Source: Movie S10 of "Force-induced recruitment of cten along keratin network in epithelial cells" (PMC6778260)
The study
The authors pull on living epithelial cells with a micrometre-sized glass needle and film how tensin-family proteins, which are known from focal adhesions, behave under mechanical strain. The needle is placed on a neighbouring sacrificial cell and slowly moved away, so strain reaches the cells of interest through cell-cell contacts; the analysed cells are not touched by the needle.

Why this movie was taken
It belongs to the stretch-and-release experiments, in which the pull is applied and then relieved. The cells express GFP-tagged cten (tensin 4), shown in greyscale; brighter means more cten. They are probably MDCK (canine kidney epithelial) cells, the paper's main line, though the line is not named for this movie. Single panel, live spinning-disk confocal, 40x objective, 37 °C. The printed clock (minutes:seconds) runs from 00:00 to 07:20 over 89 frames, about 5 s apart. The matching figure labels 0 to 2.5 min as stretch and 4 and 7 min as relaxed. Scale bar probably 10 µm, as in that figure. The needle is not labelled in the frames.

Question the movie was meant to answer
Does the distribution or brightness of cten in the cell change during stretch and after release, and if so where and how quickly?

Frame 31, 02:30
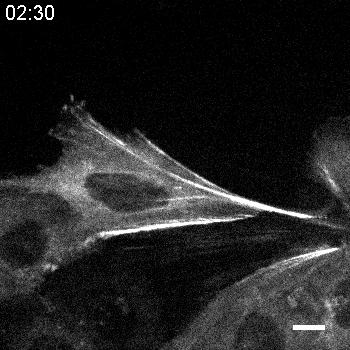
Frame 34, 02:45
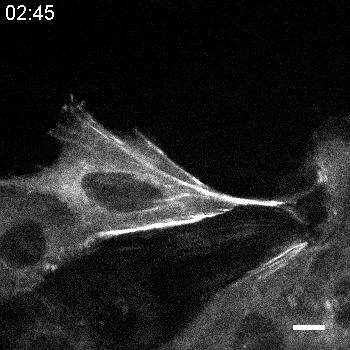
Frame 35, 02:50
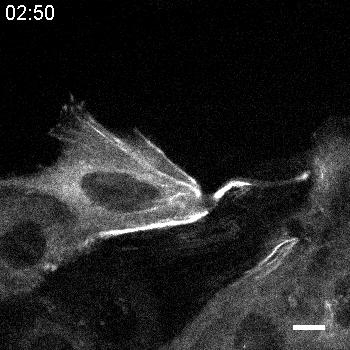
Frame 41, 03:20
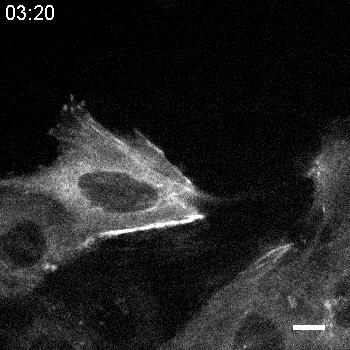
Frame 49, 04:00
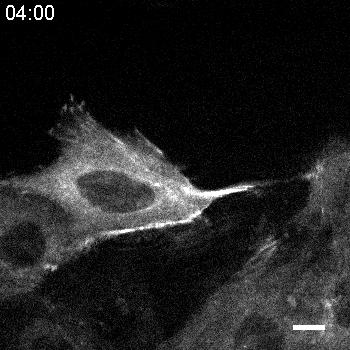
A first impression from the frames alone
Bundles that have buckled still carry much of their cten: binding outlasts tension. Frames: at 02:50 the process arches and the neighbour's strands bow apart, yet both stay far brighter than cytoplasm, and the process base stays bright through 02:55 and 03:05. Known: a protein following tension instantly would leave as soon as a bundle went slack. Inference: cten release is rate-limited, so bound cten is a short mechanical memory and not an instantaneous strain gauge. Shortening also concentrates bound protein, and the process base is at the display ceiling, so some early loss could be hidden.

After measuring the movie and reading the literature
Cten leaves slack bundles slowly, as published
When the pull is released and a cell's fibres briefly bow, the protein cten is partly lost but still clearly on them, and it drains away over the next minutes, which the source paper already measured and called structural memory.

Keratin bundles in these cells gather cten when pulled. The first reader saw that just after release some bundles bow yet stay bright, and inferred that cten leaves more slowly than tension does. Tension was not measured and this movie has no keratin channel, so that inference cannot be tested here directly.

The bowing is real, brief and local. At 02:50-02:55 the process of the bright cell bends and two strands in the neighbour's edge part; by 03:05 the process is a smooth shallow curve. The third structure named, the lower border, shortens but stays nearly straight, so it is not a buckled bundle. The process cannot be measured: it is clipped, then vanishes and returns one frame later. That leaves one usable bowed bundle.

In that bundle, the neighbour's strands, about two thirds of the integrated signal is left at the first bowed frame, half at the second and 40% at 03:05. The ridge stays more than twice as bright as cytoplasm. Shifting the traced end points does not change this, and attached puncta stay sharp throughout, though the strands themselves may lift. 'Still carry much' is therefore fair, but a good part goes early, starting before the strands bow. The lower border behaves differently: per unit length it barely changes for some 15 s, even on its unclipped flank, and then decays over minutes. Its total does fall by a fifth to a quarter as it shortens, so some loss there is likely too.

The best support for cten outlasting load comes from Movie S9, where a torn keratin stump keeps cten for about five and a half minutes. That is one of three other movies opened; the other two have no release to test.

All this is in the source paper. Fig. 2 uses this very movie, plots the decay along the fibres, and shows across 28 measurements, averaging about 0.3 per min, that the rate depends on how long the cell was stretched. My lower-border slope, -0.24 to -0.29 per min, is of the same size although fitted differently. The text describes cten staying on broken fibres despite release of tension, and structural memory. Only the bowed frames go unmentioned. Slow loss after tension is removed is also known for focal-adhesion proteins.

What remains open is why the strands that bow lose cten sooner than the border that does not. It is one bundle against one, in different cells and measured differently; I give it 0.12. Faster, unclipped imaging with a keratin channel would settle it.

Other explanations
1. Incomplete unloading: bundles still carry load, and the signal follows slow decay of tension. For: the process unbends within 10-15 s and the lower border never bows. Against: torn ends in S9 keep cten for minutes. 0.3 as a contributor for the lower border, 0.1 as the whole story. Untested: no force reading.
2. Shortening and clipping mimic retention. For: lower border shortens about 24% and is clipped. Against: its unclipped flank is unchanged at release, and the little-clipped neighbour strands are also bright. Contributor 0.5, not the whole story.
3. Focus. For: the process vanishes and returns. Against: puncta sharpness is steady in three attached areas. It may still explain part of the strands' early fall, as they can lift alone. 0.3 as a contributor.
4. Thick or folded cell edge rather than bound cten. Against: lower-border excess was about 32-69 before stretch and about 920-1030 before release. 0.05.

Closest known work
PMC6778260 (opened) is the nearest: same protein, same movie, same conclusion of slow dissociation and memory. Left as new: only the detail that a fibre is seen to bow while still carrying cten, and possibly a difference in early loss between two bundles.
PMC3767655 (opened by passages): after Rho-kinase inhibition focal-adhesion proteins leave with different time constants (zyxin and VASP 7-8 min, others slower), explained by FRAP rates. Same idea; different proteins, structure and way of removing tension.
PMC3749209 (opened by passages): paxillin and zyxin at stress-fibre strain sites; actin, not keratin, and not a release experiment.
PMC9563781 (abstract only): epiplakin becomes keratin-bound under ER, oxidative or UV stress; not stretch.
No other paper on cten, keratin and force appeared in the searches.

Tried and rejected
A check: ridge window placed below the cell by a coordinate error; discarded and redone with an overlay. A check: tracing left the strand at frames 38 and 41-49; those values dropped. A check: per-frame end points but no overlay; repeated with overlay and random end points in a check, same result. A check: thresholded mask loses the second strand at frame 36; rough check only (62.9k at 31, 36.2k at 35). Exponential fits to the lower border gave negative plateaus, so only slopes are quoted. S9's right-hand fragment was not used because it moves through the window. My earlier suggestion that focus change might be general was not borne out: attached puncta stay sharp.

